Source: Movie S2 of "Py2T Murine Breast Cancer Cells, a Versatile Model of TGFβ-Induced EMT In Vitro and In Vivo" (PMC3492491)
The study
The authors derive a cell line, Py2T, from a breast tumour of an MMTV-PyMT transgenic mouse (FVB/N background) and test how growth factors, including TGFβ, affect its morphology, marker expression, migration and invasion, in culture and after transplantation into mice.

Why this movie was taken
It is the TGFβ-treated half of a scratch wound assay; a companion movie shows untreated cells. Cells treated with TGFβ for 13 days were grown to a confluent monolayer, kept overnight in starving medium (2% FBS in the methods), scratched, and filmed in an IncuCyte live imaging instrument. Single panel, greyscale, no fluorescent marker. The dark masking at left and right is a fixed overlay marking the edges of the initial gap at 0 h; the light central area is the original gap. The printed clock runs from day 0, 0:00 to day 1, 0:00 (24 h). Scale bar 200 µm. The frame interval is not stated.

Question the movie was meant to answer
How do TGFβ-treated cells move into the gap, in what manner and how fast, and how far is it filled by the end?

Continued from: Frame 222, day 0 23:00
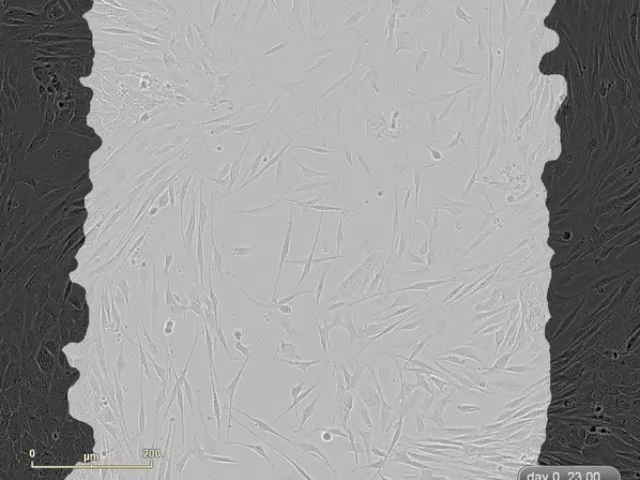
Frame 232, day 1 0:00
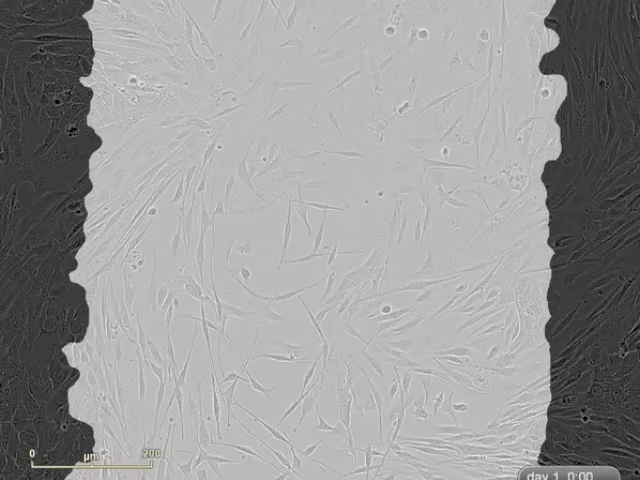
After 24 h, the TGFβ-treated cells have colonised the gap across its whole width without rebuilding a continuous sheet: spindles cross and point many ways, and bare pockets remain left of centre and in upper mid-gap. Early on, packed streams advanced about 35-50 µm/h and leaders met by about 12 h. Later filling became inefficient because motile cells lacked a shared direction, probably reflecting weak contact cues, although junctions were never visible and only the untreated movie can tie this to TGFβ.

Division still contributes. The lower-left pair had gone by 23:30, leaving flattened cells among the spindles, and the lower mid-gap sphere also respread. New spheres lie near the top and right edge. Two at the top are about 50 µm apart; one was already round at 23:30, while the other replaced a spindle since then, so they are separate cells. A bulb-shaped cell, distinct from the two adjoining bodies seen earlier, crawled about 90 µm in the last hour from mid-gap into the bare pocket left of centre, so single cells still seed open space. Migration opened the gap to colonisation; proliferation increasingly thickened it.

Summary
After 13 days in TGFβ, Py2T cells behave as loosely attached, front-rear polarised migrants, consistent with a mesenchymal state. Scratching removed neighbours on one side (0:00). Within 90 minutes, border cells extended protrusions and crawled, probably through Rac-driven fronts, new integrin adhesions and myosin-driven rear retraction. A packed upper-left lobe advanced about 35-50 µm/h through 7:30, while elsewhere single cells detached from about 2:00. Isolated cells turned, stalled with competing protrusions, or dragged long tails, so rear release often seemed limiting. Cells from opposite sides met in the upper gap by about 12:00 and interleaved without forming a joined front.

Division, first followed convincingly through respreading at 10:30 in the sheet, was clear inside the gap by 14:00-14:30. Rounded cells per covered area roughly tripled between 8-12 h and 17-21 h, though not every rounded cell was seen to divide. At 24 h, crossing, variously oriented spindles spanned the gap, with bare pockets remaining. Crawling colonised the space; division increasingly thickened the population. Junctions and signalling were never visible, so their roles here are inferred.

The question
The cells enter first as a mixture of loose streams and single spindles, then mainly by individual, weakly directed crawling. The best stretch of front advanced about 35-50 µm/h; single cells often ran 80 µm/h and one reached about 125 µm/h, usually along the wound. Leaders crossed the roughly 770 µm gap from both sides by about 12:00, an average near 30 µm/h per side at the fastest places. By image texture, cells covered about a quarter of the gap at 4 h, half at 8 h, two-thirds at 12 h and four-fifths at 24 h, with little gain after about 16 h. Thin or unfocused cells make these figures approximate.

In the untreated companion, whose gap was slightly narrower (about 720 µm), broad cells advanced as joined fronts, about 24 µm/h per side, and closed the gap by about 13 h. TGFβ-treated cells are therefore locally faster but less cohesive, and they close the gap less completely. One field of each cannot show how general this is, and neither movie separates migration from proliferation quantitatively.

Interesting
First, the upper-left lobe advanced as a packed group, including broad cells, while other borders shed spindles (7:30). Cells may occupy different EMT states, since even untreated Py2T cells are described as partly through EMT [PMC6092323], or local crowding may guide them. The difference is clear, its cause uncertain. Imaging E-cadherin and vimentin reporters while varying density would test this.

Second, cells divided repeatedly despite TGFβ and low serum, more often in the gap after 17:00. They may have escaped TGFβ's known cytostatic effect, and free space may promote cycling. Untreated cells also showed many rounded cells after 12 h, so the rise need not reflect TGFβ. Division is certain, the rise moderately so, the cause speculative. FUCCI imaging with and without scratching, plus mitomycin C, would test it and measure proliferation's share of filling.

Third, some spindles rounded for division with a tail still attached (about 17:00 and 22:00). In other cells, retraction fibres kept through mitosis guide daughters as they respread over the mother's footprint [PMC7614879]; these tails may do the same. I am moderately sure of the tails, unsure of their function. Paxillin and membrane reporters, with laser cutting of tails, would test it.

